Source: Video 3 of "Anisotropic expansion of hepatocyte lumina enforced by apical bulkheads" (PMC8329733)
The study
The authors isolate Dlk1+ hepatoblasts (embryonic liver progenitors) from mouse embryos, culture them so that they differentiate into hepatocytes, and film how neighbouring cells make bile canaliculi (BC), the narrow lumina enclosed by the apical surfaces of adjacent hepatocytes.

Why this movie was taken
It is part of the basic description of BC formation in culture; no knock-down is mentioned for it. The cells stably express LifeAct-EGFP, which labels F-actin; F-actin is enriched at the apical surface that lines the lumina. Two panels show the same field: bright-field on the left, LifeAct-EGFP (green) on the right. Widefield epifluorescence microscope, 20× objective, 37°C; imaging in this type of experiment began on day 3 of culture. One image every 10 min; the movie covers a 25-h window, played at 12,000× normal speed. No clock is printed, and the point in the recording where the window begins is not stated. Scale bar 10 µm.

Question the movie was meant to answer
How do the lumina between neighbouring cells change in shape, extent and arrangement over time?

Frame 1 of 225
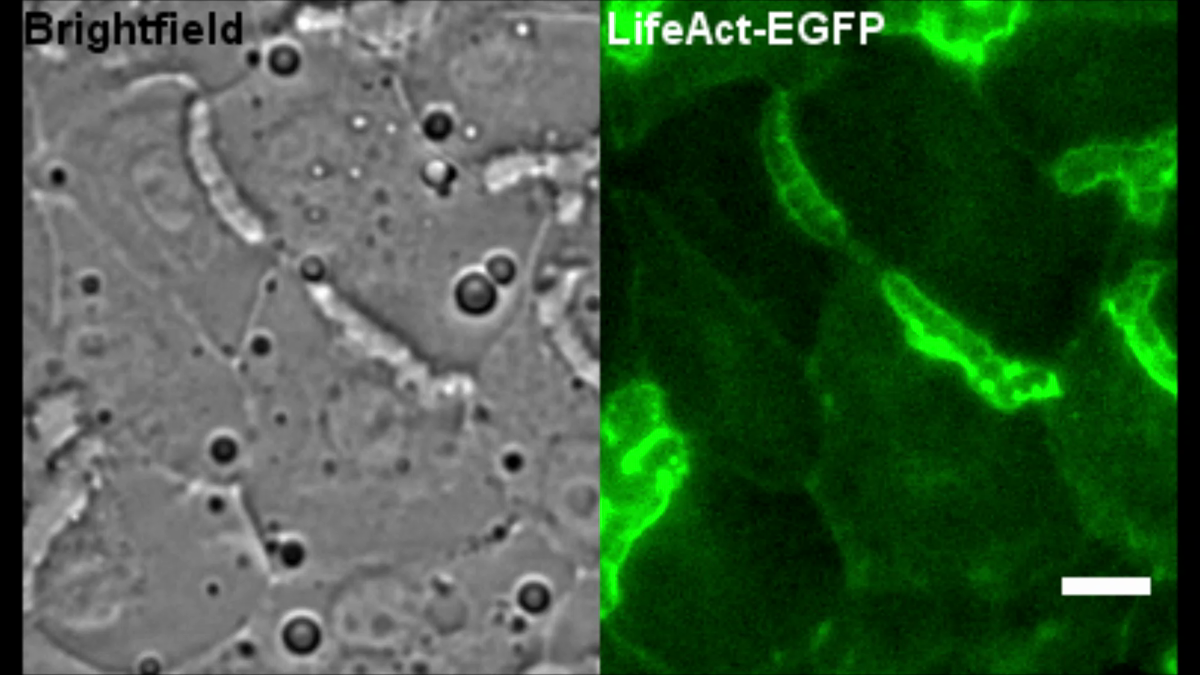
Hepatocytes place their apical surfaces along the sides they share with neighbours, so two adjacent cells together enclose each bile canaliculus. In the liver, tight junctions seal these lumina, transporters secrete bile salts and ions that draw in water, and the actomyosin cortex resists the resulting pressure. A simple pressurised cavity would tend to round up, yet canaliculi become narrow tubes that join into a network. The movie follows how these lumina elongate, branch or connect as the cells differentiate.

Lumen formation is already well under way. The large central cell shares two elongated lumina with its neighbours, phase-bright in bright-field and outlined by LifeAct-EGFP, while the other cell borders carry little F-actin. These cells have therefore concentrated their actin at the apical domains. The two lumina end on either side of a narrow gap, about 6 µm long, near where three cells appear to meet, and only a faint LifeAct strand links them, so an open connection is not evident. Short actin-rich bars cross the lumina in places. They match the apical bulkheads described in this type of culture, where paired folds of the opposing cells' apical membranes, joined by adherens and tight junctions, tie the two cells together and bear load against luminal pressure (PMC9930133); widefield alone cannot show that structure. The lower lumen's F-actin is stronger on the side of the neighbour, whose cytoplasm is also brighter than the central cell's, so a difference in reporter level probably explains at least part of this. Wider, irregular lumina lie between surrounding cells. The dark spheres in the cytoplasm are probably lipid droplets.

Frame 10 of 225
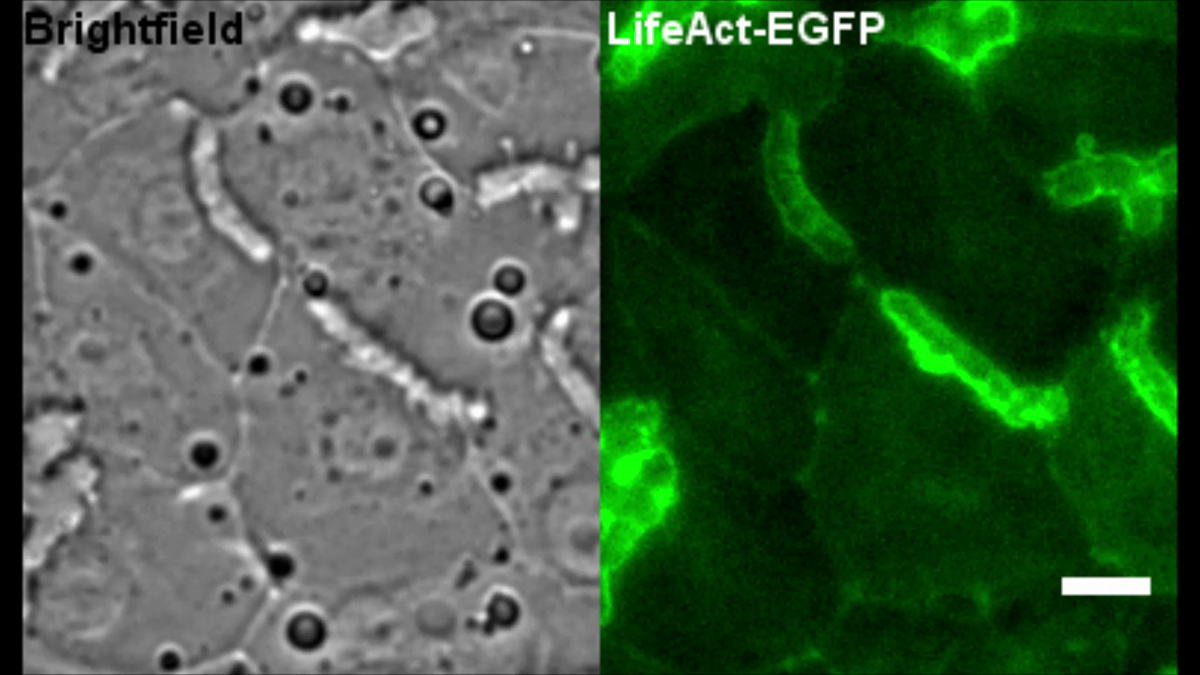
Over about an hour, the hepatocytes keep their apical domains on the same shared borders while remodelling the actin-lined walls. The central cell's two lumina barely change in length and do not join: a small LifeAct-rich spot remains in the gap, with no visible open channel. In the upper lumen some of the transverse actin bars keep their places for most of the hour, as expected of stable bulkheads, so the junctions, cortex and bars together could hold a lumen's overall shape even as its local contours shift. At the far end of the lower lumen, the actin-bounded pockets rearrange from image to image, which fits mobile folds of apical membrane better than fixed partitions, although focus changes could contribute.

The branched lumen on the central cell's opposite side shows small nubs early on, and a round, LifeAct-outlined bud stands on it in the last image; a lumen nearby briefly shows a similar knob at its tip. Such inward blebs, where apical membrane bulges into the cytoplasm, are produced in these cells when luminal pressure is raised by injecting fluid (PMC9930133), so these lumina are probably under pressure. Whether such a bud retracts or grows into a branch is not yet clear.

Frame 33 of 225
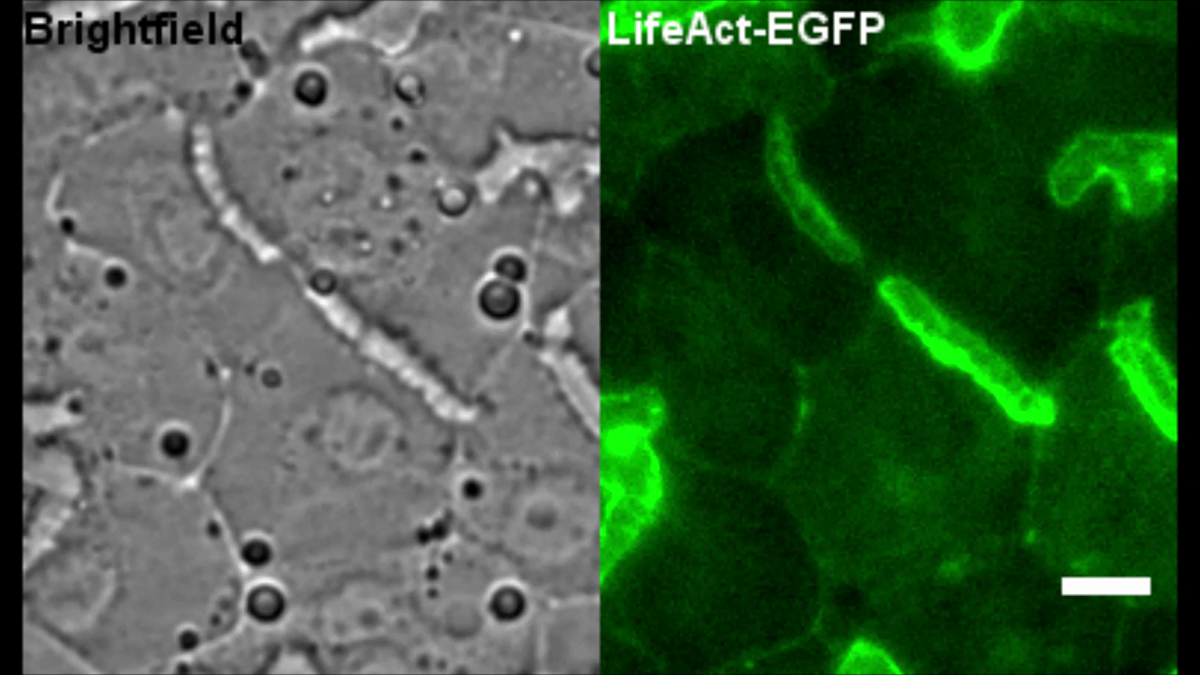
The hepatocytes are straightening their existing canaliculi rather than making new branches. Over roughly two and a half hours, the lower lumen on the central cell loses its bent, knobbly far end, and its LifeAct-lined walls become smoother and more parallel, while its width stays much the same. The upper lumen slims from about 4 to 3.3 µm while keeping its place on the cell border. Cortical tension could be flattening apical folds, perhaps helped by neighbours shifting and pulling the shared border straight. Loss of luminal fluid could narrow the upper lumen, but since the lower one does not narrow, this is not a general deflation.

The gap between the two lumina shortens from about 6 to 3.5 µm, partly because the lower lumen's near end moves toward the upper one, but both ends stay closed. Bright-field still shows transverse bars across the tubes, so the contents may be subdivided even as the outline smooths.

The round bud on the branched lumen is gone in the very next image, so it lasted no more than about 20 minutes. This fits a transient bleb retracted by the cortex, not a new branch. That lumen then bends into a blunt hook, so its shape remains plastic.

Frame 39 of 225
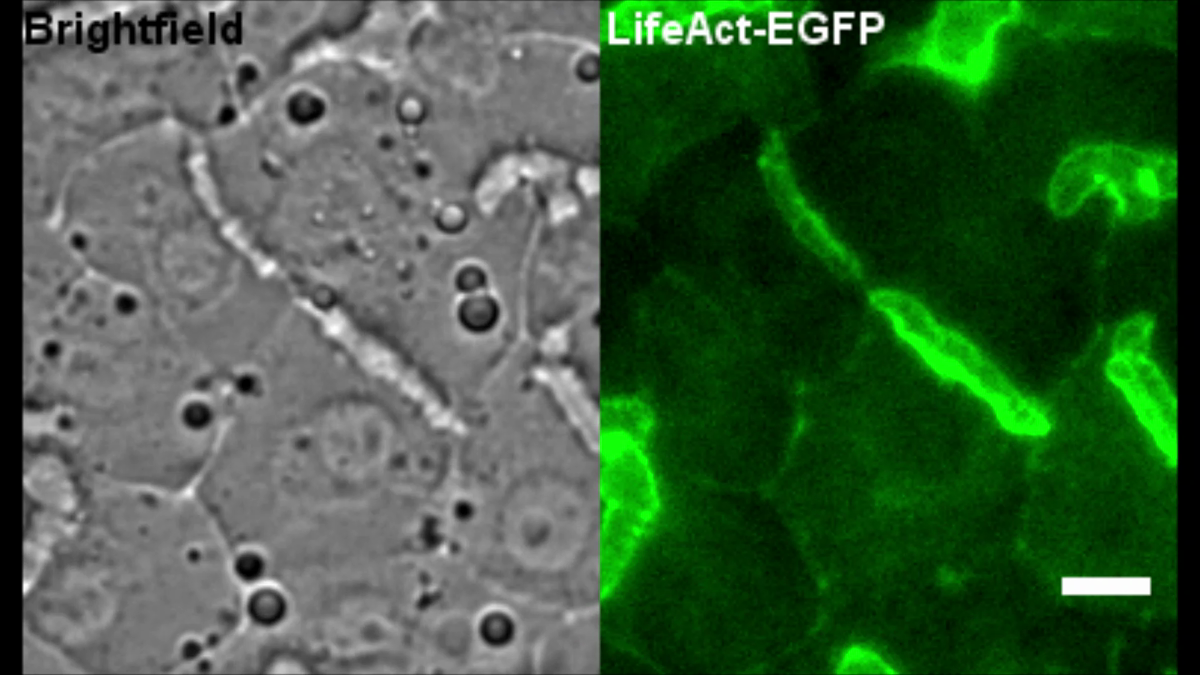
The two lumina of the central cell are being brought closer end to end without growing or opening into each other. Within only about 40 minutes, each keeps roughly its length while the facing ends draw together along the shared border, so the gap shrinks from about 3.5 to little more than 1 µm, mostly in the last image. The upper lumen's facing end now tapers to a point with a faint LifeAct-positive link to its neighbour, but no channel is visible. Cell movement or tension along the border could be pulling the closed ends together, possibly before fusion.

The lower lumen tapers toward its far end, where the actin-bounded pocket shrinks and splits into smaller holes rather than vanishing, so some folded apical membrane is still held there. Local narrowing, or fluid shifting toward the near end, would fit, but focus could contribute.

In the hooked lumen, a LifeAct-rich focus strengthens and persists. It may be an apical fold gathering F-actin, or a wall seen edge-on; the hook itself holds its shape, so it is no brief bulge.

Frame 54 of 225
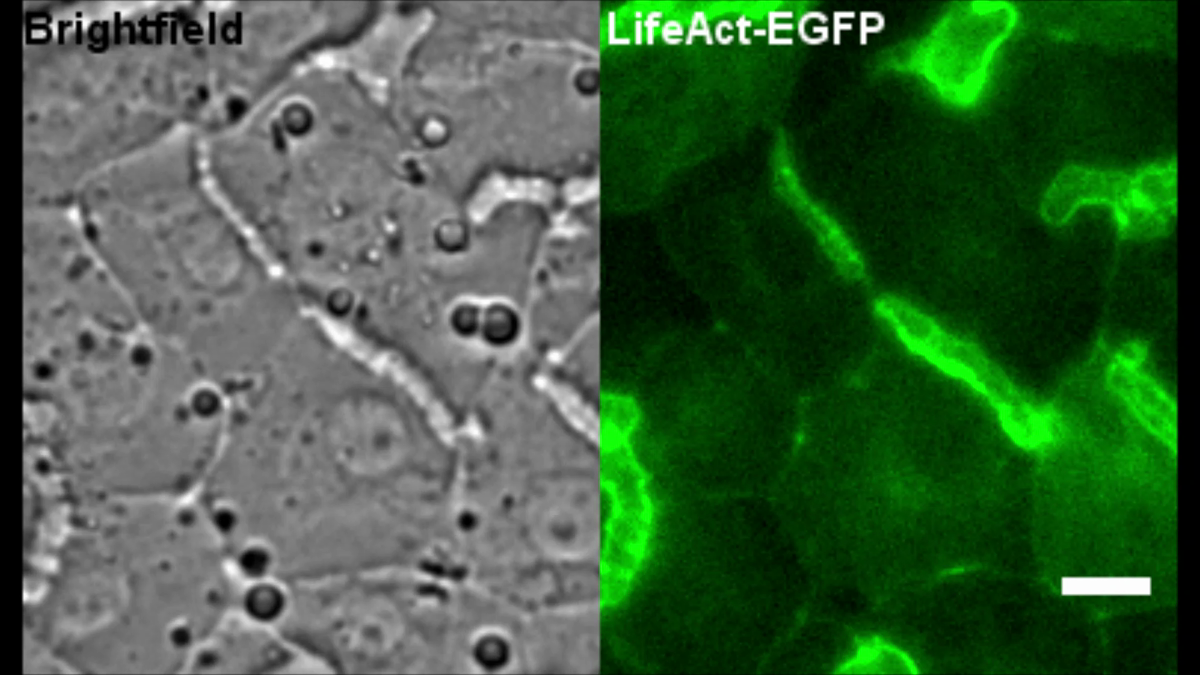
The hepatocytes keep the central cell's two lumina separate while reshaping each along its length. Over about 100 minutes, the end-to-end approach stalls: the narrow gap persists, the upper lumen's facing tip becomes blunter, and no channel opens. The earlier approach was therefore not the immediate start of fusion; intact junctions probably still seal the facing ends.

The upper lumen slims, most clearly in bright-field, while the lower lumen's far end broadens into a LifeAct-rich knob where it meets other cell borders. Local fluid redistribution, cortical contraction or gathered apical membrane could explain this tubular-to-bulbous profile. By the last image the knob flares along the contact, perhaps the start of a branch.

The neighbour beside that end also brightens diffusely in the last image, perhaps because it thickens or overlaps more, so the knob's added brightness need not mean more F-actin. The hooked lumen's arm slims, but its shape and inner LifeAct-rich focus persist, supporting a stable fold or junctional site rather than a bleb.

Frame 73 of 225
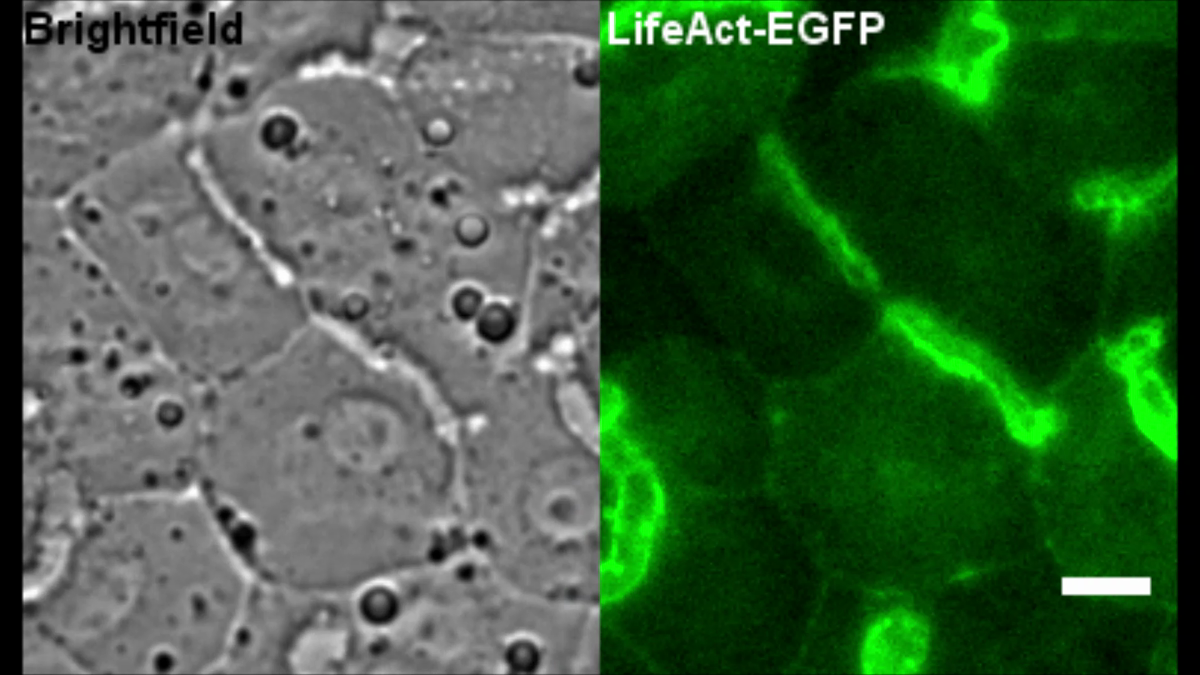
The hepatocytes are losing luminal volume in several canaliculi while keeping them as separate, actin-lined compartments. Over about two hours the hooked lumen first holds its width. Then, within the last 20 minutes or so, its arm shortens and its open interior collapses into a compact LifeAct-positive remnant, and the bright-field lumen shrinks too, so focus alone is unlikely. Such speed suggests expulsion of fluid, by contraction of the pericanalicular actomyosin or by a leak or drainage into connected space. In human hepatocyte cultures, myosin-dependent canalicular contractions open and close every 20-30 minutes (PMC4867683), fast enough for this collapse, although images 10 minutes apart cannot follow such a cycle. The central cell's lower lumen also narrows late, and the sac-like lumen above that cell slims. The lumen below the hook stays open, so this is not a field-wide collapse.

The two central lumina remain unconnected. Bright-field shows clearly the border between the two flanking neighbours meeting the gap, as it did near the start, so a three-cell junction probably separates them. The lower lumen's knob persists but has not extended into a branch.

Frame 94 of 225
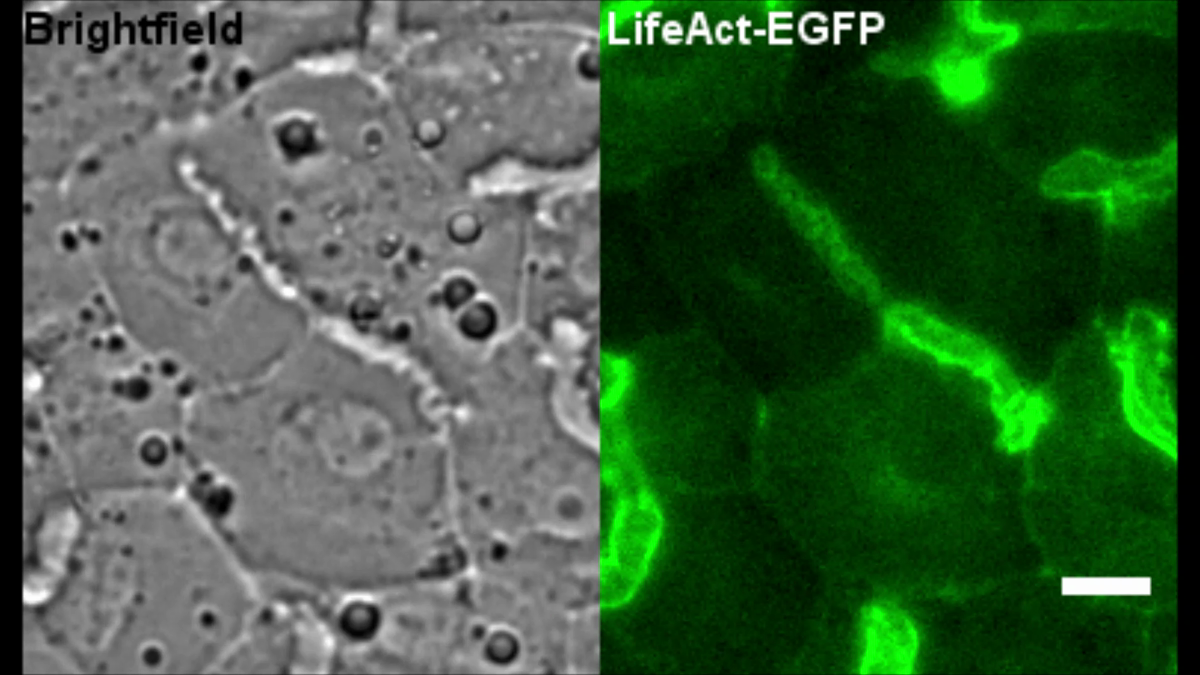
The hepatocytes refill the hooked lumen, so its earlier collapse was a reversible loss of volume. Over a little more than two hours, the compact LifeAct-positive remnant lengthens, then opens gradually into a broad pocket with thin walls, and bright-field shows the lumen widening too. Secretion drawing in water, once cortical contraction eases or a leak reseals, would explain this slow filling; inflow from connected lumen beyond the field is also possible. The F-actin outline probably thins because the cortex spreads over a larger surface. A short LifeAct-rich spur along the adjoining border persists, supporting a stable fold or junctional site.

The central cell's lower lumen also regains some width, and its knob resolves into folded, actin-lined pockets, suggesting apical membrane stored there rather than a solid actin plug. By contrast, the sac-like lumen above condenses into a bright ball, so neighbouring lumina change volume independently. The two central lumina now nearly touch end to end, but no open channel is visible.

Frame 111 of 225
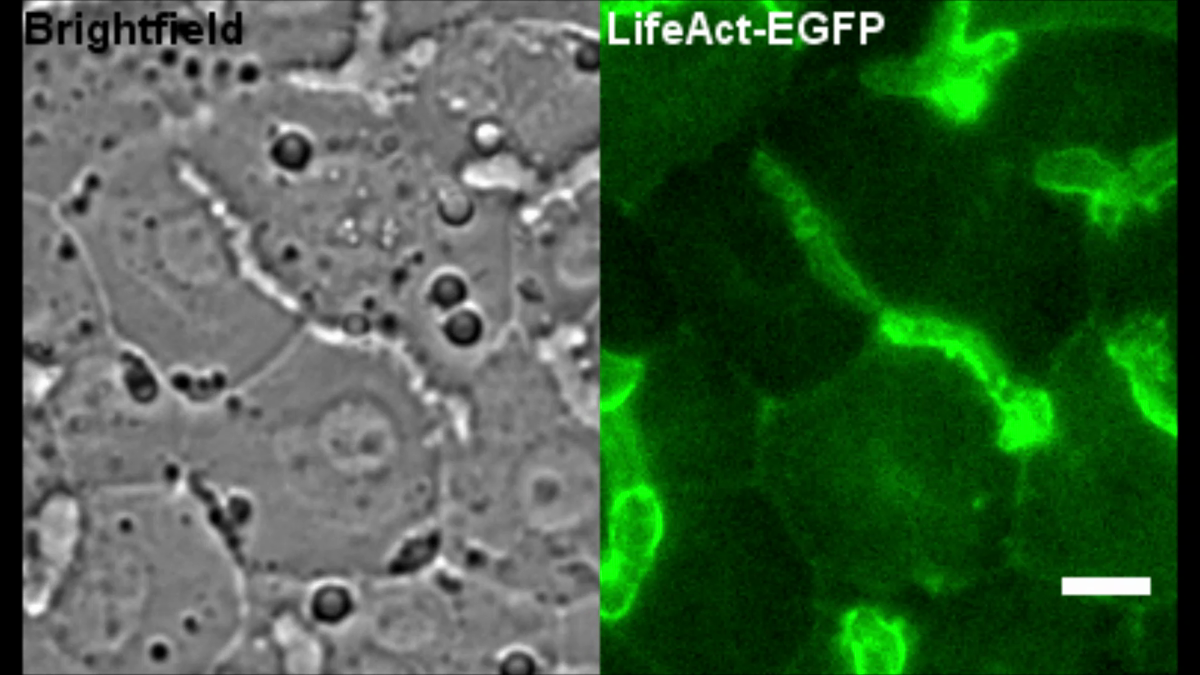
The hepatocytes are shrinking the central cell's lower lumen while keeping it closed off from the upper one. Over nearly two hours, its LifeAct-lined walls draw together into a slim, arched tube and its phase-bright interior thins to a beaded line, so volume has probably been lost. The terminal knob becomes broader and more compact, as if apical membrane and cortex gather there while the shaft narrows; it still does not extend as a branch.

The upper lumen bows and widens partway along, while its far end narrows. Fluid shifting within it, or uneven cortical tension, could do this. Its tapered tip almost touches the lower lumen, but the neighbours' border still meets the junction and no open channel is visible.

The refilled lumen stays open, so its recovery is more than a brief swelling. Its spur changes shape repeatedly and ends as a small actin-outlined loop, suggesting a side pocket rather than the stable fold or junctional site proposed earlier.

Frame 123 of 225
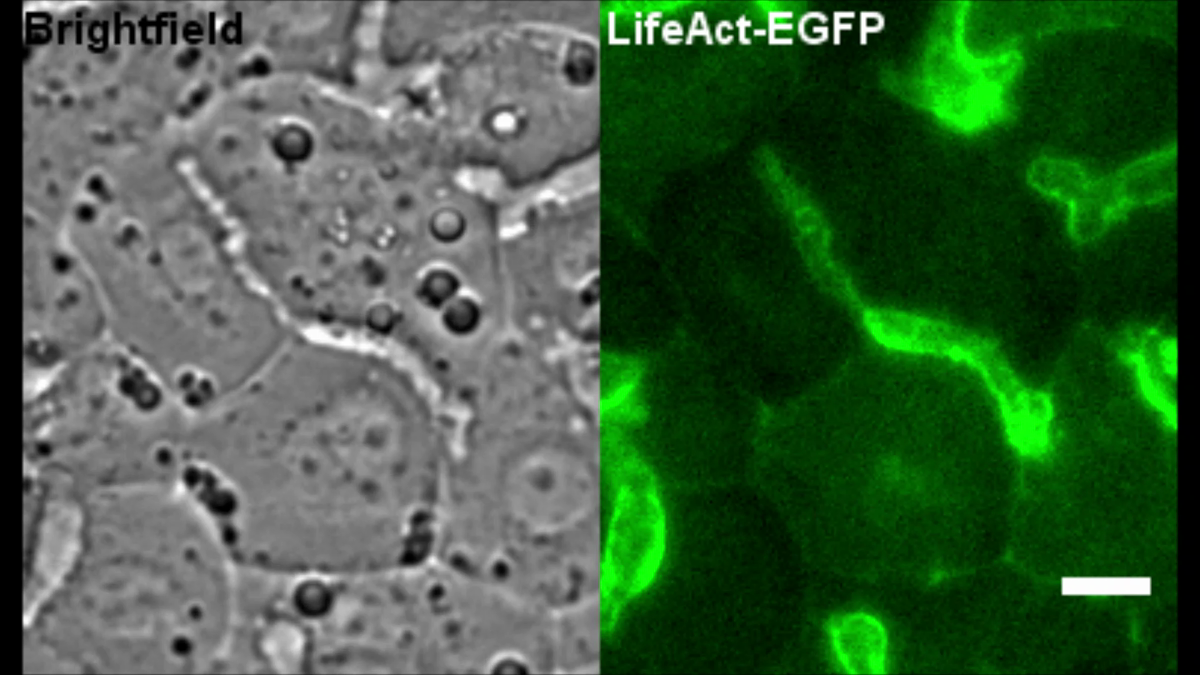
The hepatocytes are redistributing the central cell's lower lumen back into its shaft. Over roughly 80 minutes its LifeAct-lined walls separate slightly near the three-cell junction, and the beaded bright-field interior becomes a more continuous band. The terminal knob slims only a little, but small actin-ringed pockets become visible inside it, so it holds folded apical membrane rather than a solid actin mass. Fluid or membrane held at the knob may be returning to the tube, though fresh secretion could also refill it.

The upper lumen narrows toward its facing end and now meets the lower one at a point. Bright-field looks nearly continuous there, but the LifeAct walls pinch together and their intensity jumps exactly where the neighbours' border arrives, so the lumina are touching without a demonstrable open channel. The jump probably reflects different reporter levels, since the lower neighbour's cytoplasm is also about twice as bright as the upper neighbour's, although cortical actin may differ too.

In the refilled lumen, the main arm shortens while the spur, after narrowing midway, opens into a rounded lobe matched by a phase-bright stub. This strengthens the side-pocket reading; fluid may pass between lobes, but an actin-rich wall still marks their meeting point.

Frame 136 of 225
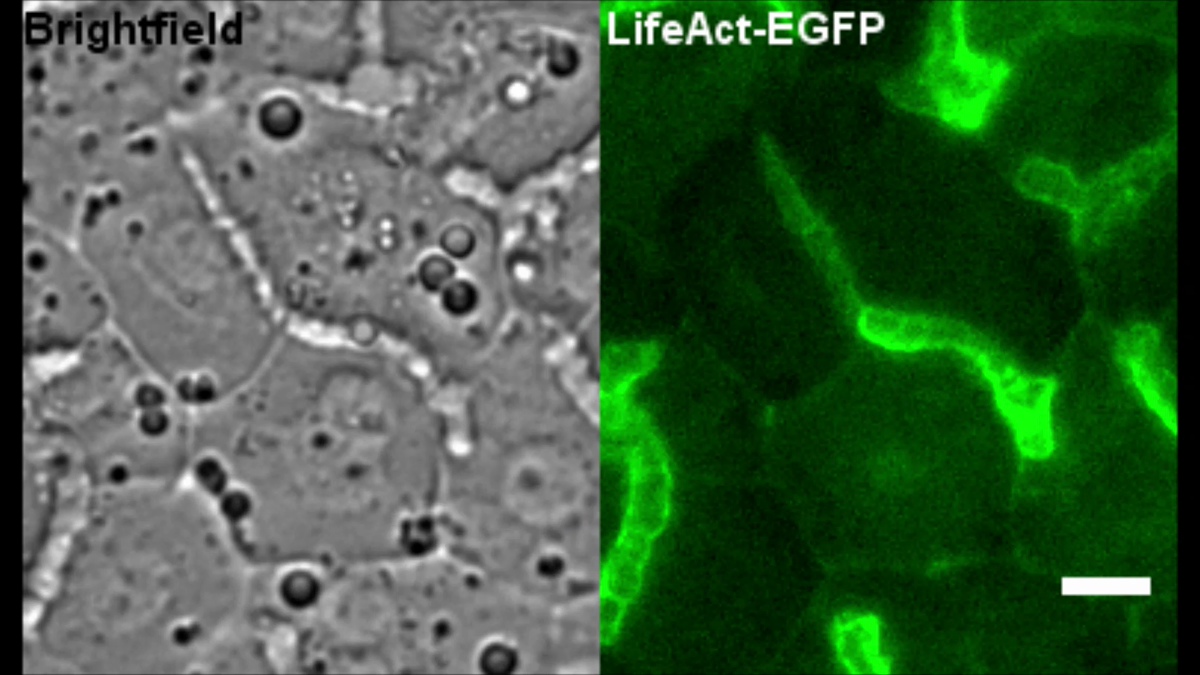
The hepatocytes are reopening the far end of the central cell's lower lumen, a local change in shape rather than growth of a new canaliculus. Over nearly 90 minutes the compact terminal knob first broadens, then flares into a LifeAct-outlined pocket with a wider phase-bright interior, while the shaft beside it stays narrow. Fluid moving into the end, or secretion trapped beyond that constriction, could unfold apical membrane gathered there.

The upper lumen loses its midway bulge and becomes a slim, straight tube, suggesting fluid loss or greater cortical tension. The lower lumen's facing end now shows a blunt actin cap at the three-cell junction, so close contact still has not become an open channel.

Beyond the flanking neighbours, a broad sac narrows steadily into a tube crossed by actin bars, probably apical folds or partitions exposed as it deflates. In the refilled lumen the side lobe narrows again while the main arm stays open, so that pocket is reversible too.

